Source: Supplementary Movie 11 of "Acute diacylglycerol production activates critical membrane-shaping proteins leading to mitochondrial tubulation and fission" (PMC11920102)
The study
The authors ask how lipids of the outer mitochondrial membrane, diacylglycerol (DAG) in particular, influence proteins that shape mitochondria. They use live cells and a cell-free system of purified proteins on artificial membranes attached to glass. Two of the proteins are endophilin B1 (EndoB1), a BAR-domain protein, and Drp1, a GTPase of the dynamin family.

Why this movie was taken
To watch both proteins act together on a flat membrane. There are no cells. A planar lipid bilayer (80% DOPC, 15% cardiolipin, 5% DAG) is filmed while buffer carrying the N-BAR domain of EndoB1 fused to mEGFP, Drp1 and GTP is flowed in. Left panel, magenta: membrane, labelled with the fluorescent lipid TR-DHPE. Right panel, green: EndoB1 N-BAR-mEGFP in the same field. Drp1 has no panel of its own. Fluorescence microscopy; each panel is 23.8 µm wide; frame interval 2.4 s, 120 frames (just under 5 min), played at 10 frames/s.

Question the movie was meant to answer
What happens to the bilayer over time when both proteins and GTP are present, and where does the EndoB1 signal appear relative to the membrane signal?

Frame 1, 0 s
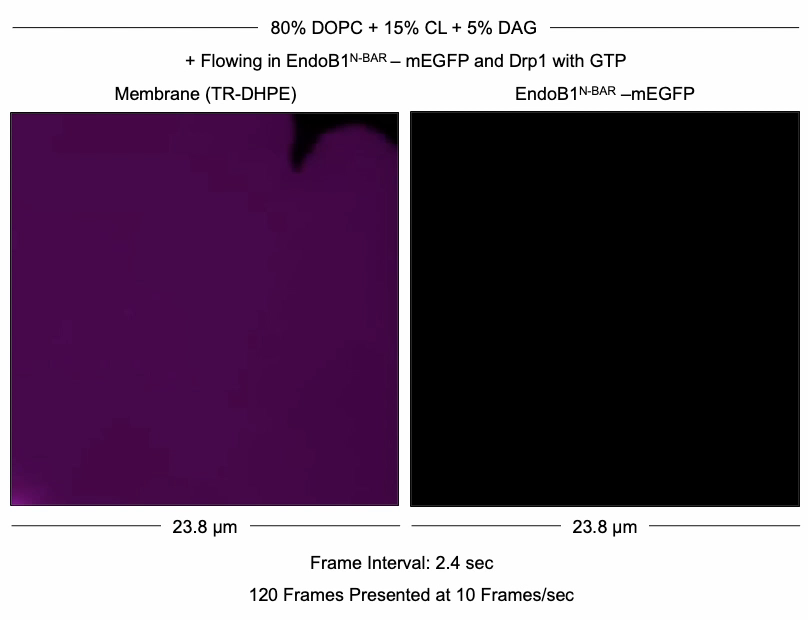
The system is a stripped-down stand-in for the outer mitochondrial membrane: a fluid lipid bilayer resting on glass, with two membrane-shaping proteins about to reach it. DOPC forms the bulk of the sheet. Cardiolipin adds negative charge, which is known to attract Drp1 and probably helps recruit the N-BAR domain too. DAG, with its tiny headgroup, leaves gaps in headgroup packing where an amphipathic helix could insert. In related N-BAR proteins, crescent-shaped dimers press on the lipids while their helices wedge into one leaflet, so crowding on a membrane can bend it into tubules. Drp1 assembles into helical collars on curved membrane and uses GTP hydrolysis to constrict them. The experiment asks what the two do together to a flat sheet, although Drp1 is unlabelled and its action can only be inferred.

At this moment the bilayer is at rest. TR-DHPE is spread almost evenly, as expected of a continuous, flat membrane, and the sheet ends in smooth lobes beside a small membrane-free patch at one corner. A brighter spot at the opposite corner probably marks some extra lipid. EndoB1 N-BAR gives no detectable signal, so it has not yet accumulated on the membrane, and no tubules or holes are visible within the sheet.

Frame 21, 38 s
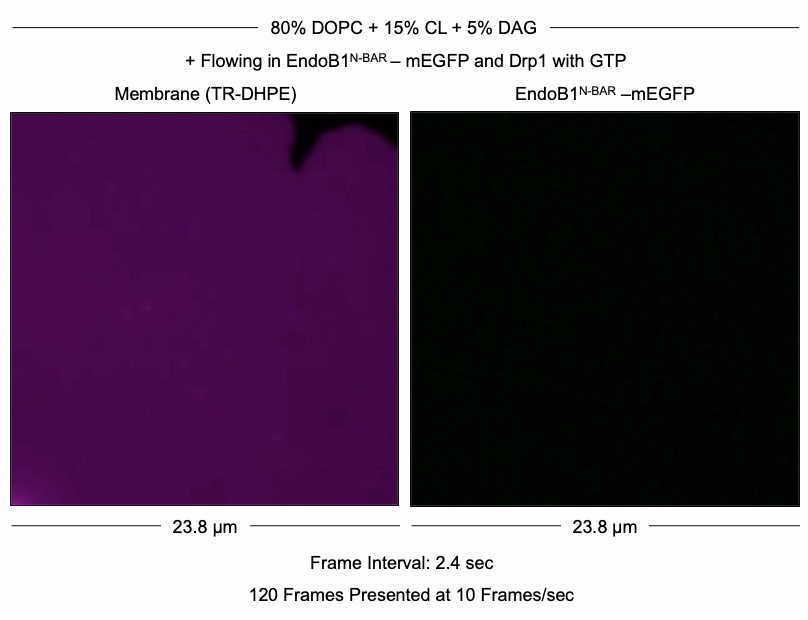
EndoB1 N-BAR is reaching the bilayer and, by 38 s, has begun to bind it. Its signal is absent for about the first 20 s, then a very faint haze appears that is equally strong over the sheet and over the membrane-free corner until about 36 s, as expected of protein still in the buffer. By 38 s the haze over the sheet has nearly doubled while the corner stays unchanged, so the added protein is probably sitting on the bilayer, spread thinly and evenly. The delay most likely reflects travel through the chamber.

The membrane has not responded yet. TR-DHPE remains even, the lobed edge holds its position, and no tubules or holes have formed. A few faint lipid specks flicker within the sheet, but they appeared before any detectable EndoB1 and have no matching protein spots, so they are not evidence of bending. In other N-BAR systems, bending depends on protein density and membrane tension (PMC4455092), and coverage here is probably still below what is needed. Whether Drp1 has arrived cannot be told.

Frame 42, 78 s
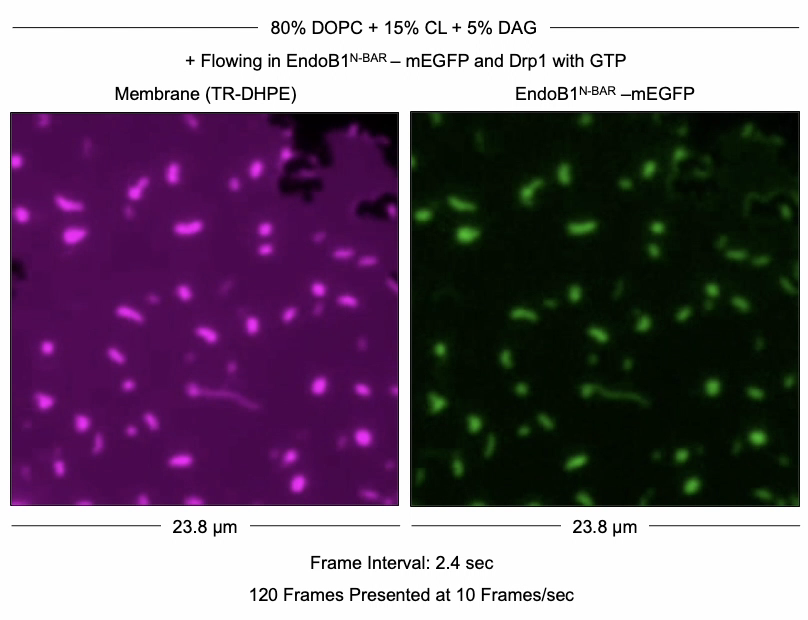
EndoB1 N-BAR has now apparently passed the density needed to bend the bilayer, and the flat sheet is being drawn into protrusions. Around 51 s, dim TR-DHPE and EndoB1 spots appear across the sheet. At first the two sets overlap only loosely and shift by around 1 µm between successive views, so the youngest protrusions probably wander through the fluid bilayer between the exposures of the two markers. By 78 s they have brightened, slowed and come to coincide closely, and many are rods about 1 to 2 µm long. One thin tubule of about 4 µm emerges from 65 s. The flat membrane between them holds little EndoB1; probably curvature recruits more N-BAR, which stabilises more curvature.

Joining begins almost at once: two short rods lying side by side become one by about 72 s.

The edge turns ragged and recedes from 57 s, and new gaps open at other margins by 78 s, with EndoB1 tracing the eroding rim. These gaps take only about 1% more of the field, whereas total TR-DHPE in view rises by about a fifth, so most of the new lipid probably flows in through the fluid sheet from beyond the field. No tubule visibly severs, and Drp1's contribution cannot be separated here.

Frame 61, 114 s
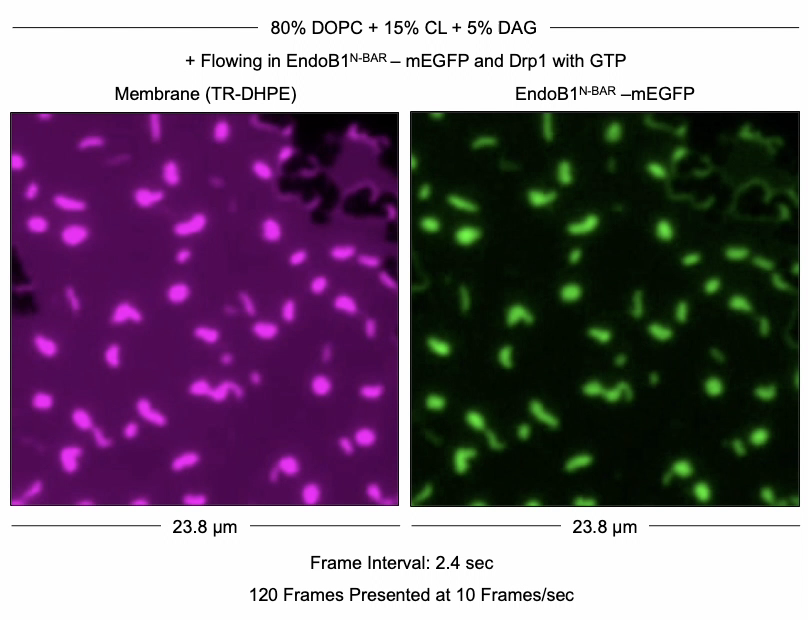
EndoB1 N-BAR and lipid keep accumulating together, and the protrusions now mostly thicken and fold rather than travel or lengthen. Both signals brighten in the existing rods, several of which bend into hooks or chevrons, while a few dim new ones appear between them. The rods have also nearly stopped wandering, perhaps because a larger, more heavily coated base drags more in the bilayer.

A small protrusion beside the long tubule joins it between about 89 and 97 s and becomes a second thick node. The tubule then shortens from roughly 4 to 3 µm and becomes a wavy, brighter strand. Part of its extra lipid and EndoB1 therefore comes from a neighbour; the waviness is probably folding, although bundled tubules too fine to resolve would look similar. Two more pairs drift together and join by 109 to 114 s, and fusion still cannot be told from close contact.

Gaps widen at two margins, leaving ragged, EndoB1-lined rims, while the interior stays continuous and poor in EndoB1. The lost area is again much smaller than the gain in the protrusions, so lipid must mostly be arriving from the surrounding sheet.

Drp1 with GTP might be expected to cut tubules: in a companion movie it visibly breaks ready-made tubes of this lipid mixture within about 20 s. No clear severing is visible here, so EndoB1 coats or the different geometry may be holding it back.

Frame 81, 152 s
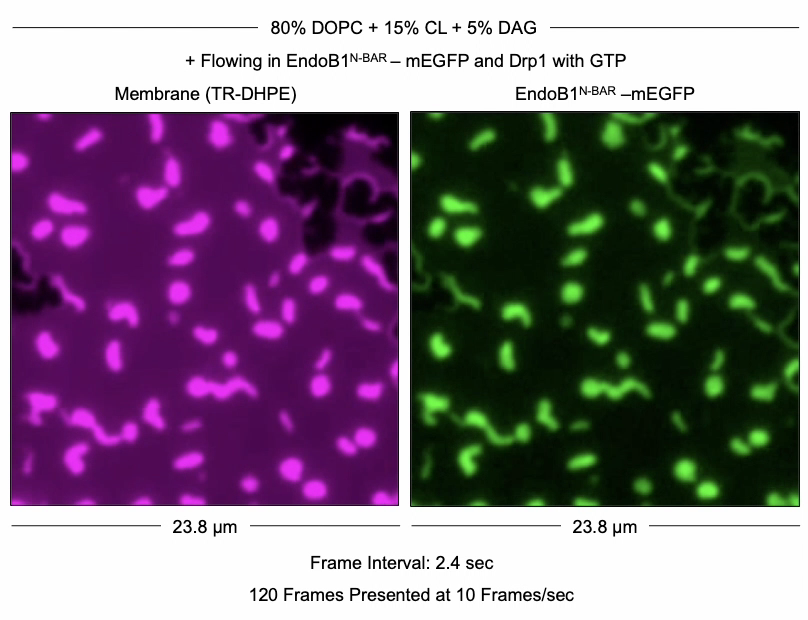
EndoB1 N-BAR and lipid are still loading into the protrusions, but linking now overtakes the birth of new ones: the number of separate bodies peaks at around 125 to 137 s, then starts to fall. The wavy strand unfolds its hooked end between about 114 and 128 s as a neighbouring spot disappears into it, and it reaches about 4 µm again, so its earlier shortening was a reversible fold rather than a lasting compaction. Another rod's thin tail extends until it touches a nearby spot around 147 s, giving a continuous-looking strand. Two adjacent rods near another margin also join between 137 and 146 s. Contact or fusion remains unresolved. Elsewhere a tailed protrusion rounds up by 128 s, and a few dim new spots appear, so nucleation continues slowly.

The sheet keeps losing area: both gaps advance inward, one reaching an existing rod, which comes to lie along its margin. The membrane remnant within the larger gap shrinks toward EndoB1-lined strands and loops, probably because bound protein favours curved rims over flat bilayer. I see no clear severing, so Drp1's cutting is either absent, rare or too fine to resolve.

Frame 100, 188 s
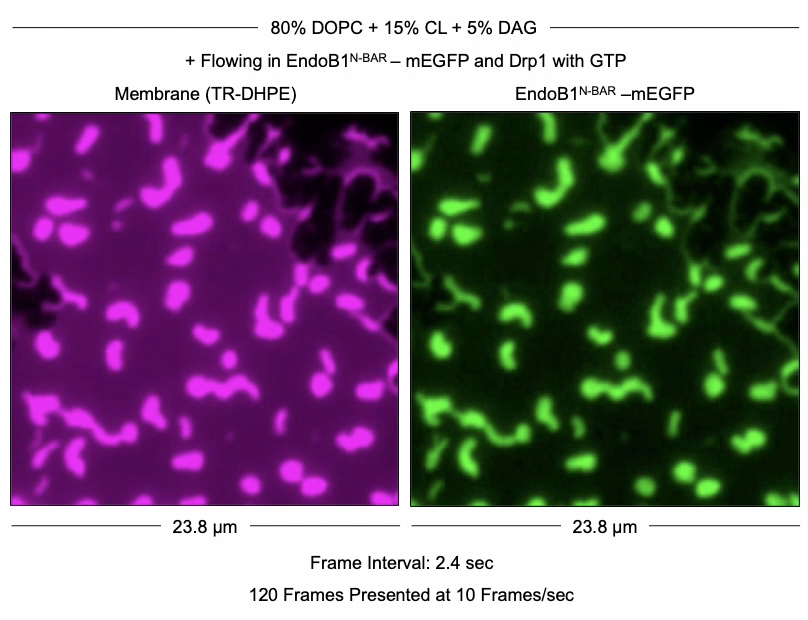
The protrusions now change mainly by joining with near neighbours, while most others hardly move. By 158 s two neighbouring rods have become one J-shaped body, and by 164 s another pair has joined into an L. A short rod swings round, merges with its neighbour by 171 s, and the combined rod links to one at the gap margin by about 183 s. These joints persist, so they are more than passing contacts, but lipid continuity is unproven. Fluid bilayer around the bases would let rods pivot; shared curvature or contacts between N-BAR coats could then hold them together.

A rounded protrusion also becomes tethered to the gap's edge. An EndoB1-lined strand already lies along the rim beside it at 154 s and connects to it by about 158 s; the strand then straightens and lengthens across bare glass as the protrusion moves back with the retreating bilayer. It was therefore probably drawn out between a fixed end and a moving body, rather than pushed out by the protrusion.

Between about 179 and 188 s, a long rod near another margin kinks as the gap reaches it, then becomes a curled piece and a fainter strand; EndoB1 thins at the kink by 182 s. This is the first plausible break. Drp1 could have cut it, but tension or detachment at the retreating edge could do the same.

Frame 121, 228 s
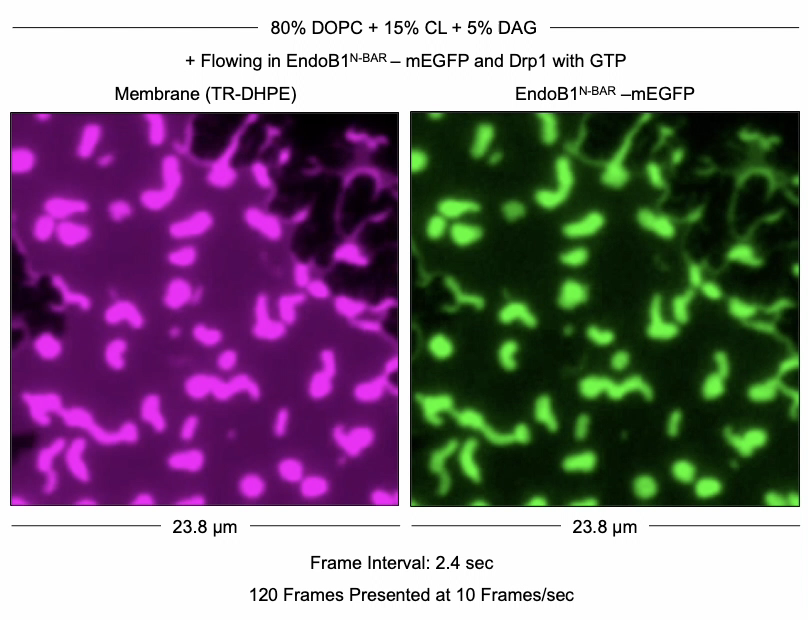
The system is now mostly consolidating: EndoB1-coated protrusions keep joining while the flat bilayer around them recedes. Two rounded protrusions beside the large gap draw together, touch by about 209 s and become one rod by 221 s, with TR-DHPE and EndoB1 both continuous along it. Touching rods elsewhere also become a single bent body. The slow approach and quick alignment would suit mobile bases in a fluid sheet followed by true fusion, but close packing of two coats could look the same.

Retreating membrane also brings protrusions together. The curled piece left by the rod that broke swings toward a neighbour as the bilayer bridging the gap's far side disappears, and joins it in a triangular mass by about 209 s, so even that possible break ends in a join. Other stranded bodies become nodes on EndoB1-lined strands. The gap spreads around the base of the tethered protrusion, whose straight strand lengthens further, and a new gap opens at another margin.

One dim hooked protrusion rounds up by 228 s, and a few faint spots appear, so nucleation has not stopped. I see no convincing severing, so joining outweighs any visible cutting by Drp1.

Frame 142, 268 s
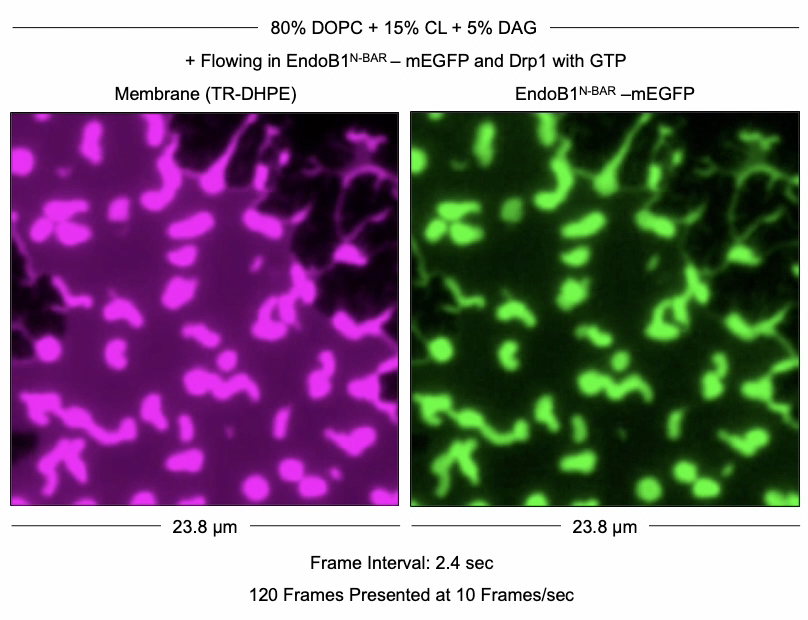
Joining continues to dominate, and the system is knitting its EndoB1-coated protrusions to one another and to the retreating bilayer edge. One faint spot brightens, then joins its bean-shaped neighbour by about 263 s. Two nodes at the large gap's margin become one body and come into contact with the L-shaped rod's cluster. In another part of the sheet, two separate rods meet at one end by 268 s and form an inverted V.

A faint, thin tubule that had formed in the flat sheet beside the wavy rod lengthens and drifts toward it. By about 245 to 251 s it lies against the rod's end and bends round it, then shortens to a stub by about 256 s and is gone by 268 s, with no loose piece visible. Uptake of a young tubule into the thicker body fits best, perhaps because lipid and coat flow readily once the two connect, though undetected release is possible.

The gaps still widen, isolating one rod on bare glass and drawing the bilayer margin into EndoB1-lined bridges between protrusions, as if these anchor the rim. The interior remains flat and EndoB1-poor. No clear cut appears, so Drp1's contribution remains unresolved.

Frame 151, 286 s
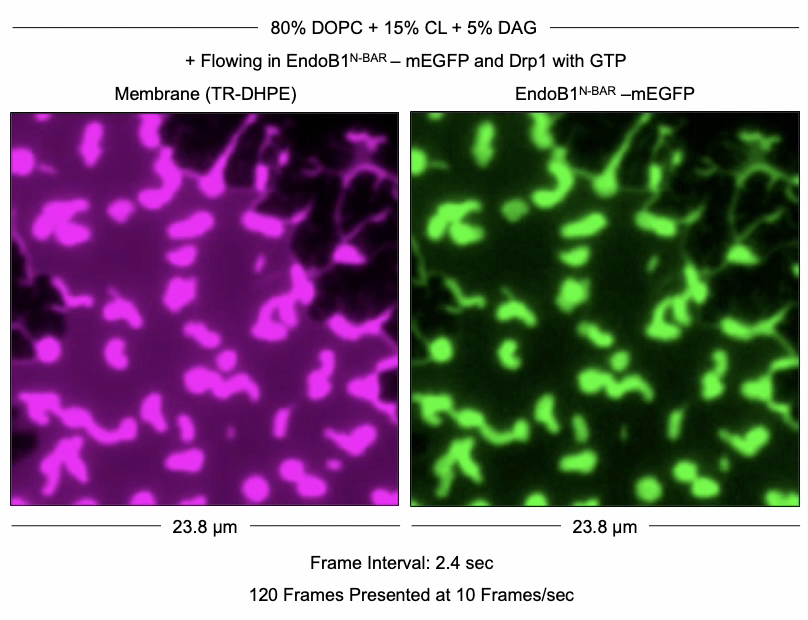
The system ends the movie still consolidating, but slowly. In a group of three EndoB1-coated protrusions, two that were separated by a narrow cleft join by about 278 s and stay joined, with TR-DHPE and EndoB1 continuous across the contact. A faint small protrusion drifts toward a round neighbour and ends as its thin tail, and the J-shaped rod draws in its pointed tip as it closes on the body above it. The apex of the inverted V also persists and fills in, which favours true fusion over passing contact, without proving it.

The gaps now widen at only about a quarter of their recent rate. Perhaps the lipid free to move is running low, or EndoB1-coated strands stabilise the rim.

Over the movie, EndoB1-coated protrusions have gathered much more lipid than the gaps lost: bare area grew from about 2 to 12% of the field while total TR-DHPE rose by at least 60%. The flat interior neither thinned nor gained much EndoB1, so the surrounding sheet probably supplied the difference. Joining far outnumbers possible breaks. It does not need Drp1: in a companion movie of EndoB1 N-BAR flowed onto the same lipids without Drp1, tubules also form, open gaps at the edge and join into networks. Those tubules are longer and thinner, so Drp1 with GTP may favour short, stout protrusions, although protein doses and timing may differ.

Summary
A fluid cardiolipin- and DAG-containing bilayer meets EndoB1 N-BAR, a domain expected to bend membranes once crowded enough, and Drp1, which uses GTP to constrict curved membrane. The sheet starts flat, with no detectable EndoB1 (0 s). A faint haze follows, and by 38 s it is stronger over the sheet than over bare glass, so EndoB1 is probably binding before any bending is visible. From about 51 s, small mobile spots of lipid and EndoB1 appear; by 78 s they are slower, closely matched rods and, in one place, a long tubule. This timing suggests a density threshold, after which curvature and binding probably reinforce each other. Meanwhile the edges turn ragged and gaps spread, leaving EndoB1-lined strands. Joining starts by about 72 s, but new protrusions keep the number rising until about 125 to 137 s. Afterwards joining dominates, and roughly 60 separate bodies become about 40 by 286 s. One rod came apart at a receding margin at about 179 to 188 s, and its curled piece then joined a neighbour. A thin tubule beside the wavy rod was taken up by 268 s. Neither shows clear cutting. Much of the interior remains flat and EndoB1-poor.

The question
With both proteins and GTP present, the bilayer reorganises from a flat sheet into bright rods, tubules and joined clusters, while gaps open at its margins. EndoB1 closely matches the concentrated membrane: spots and rods at 78 s, thicker bodies and gap-edge strands at 152 s, and joined structures at 228 and 286 s. It is sparse over flat membrane and near background over bare glass. The movie therefore answers both parts clearly at this resolution. It answers only partly how the proteins act together, because Drp1 is unseen. A companion movie without Drp1 shows that EndoB1 N-BAR alone forms tubules, opens gaps and lets tubules join, so none of these needs Drp1. Its tubules are longer and thinner than the stout rods here, but protein doses and timing may differ. True fusion, narrow constrictions and height above the glass cannot be resolved.

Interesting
First, protrusions join far more often than they break (compare 152, 228 and 286 s), although in a companion movie Drp1 with GTP cuts ready-made tubes of this lipid mixture within about 20 s. EndoB1 coats may keep Drp1 from cutting: for the related pair, excess endophilin packs between dynamin turns and blocks fission (PMC5663480). Differences in tube width, tension or Drp1 dose could also explain it. I am confident that visible cutting is rare, not of the cause. Flowing Drp1 with GTP over finished EndoB1 tubules, with Drp1 labelled and EndoB1 dose varied, would separate these.

Second, the protrusions gain far more lipid than the gaps give up: total TR-DHPE in view rises by at least 60% while bare area grows from about 2 to 12%. Inflow from the surrounding sheet is the likeliest source. A companion bleaching movie supports it, since protrusions made with both proteins and GTP refill together with the flat bilayer around them, so they stay connected to it. Enrichment of the dye is less likely, as Texas Red DHPE is described as insensitive to curvature (PMC6286342). My confidence is moderate because the brightest signals are clipped. Imaging a whole bounded bilayer patch would close the lipid budget. The same exchange means that bleaching one side of a joint would test fusion only if done locally and fast.

Third, the gaps widen at about a quarter of their earlier rate after about 268 s while EndoB1-coated strands persist. The coat might stabilise rims, or mobile lipid might be running out. I am confident of the slowing over these last 18 s, not of its cause or permanence. A longer recording, washing out free EndoB1, or cutting rim strands with a laser could distinguish these.

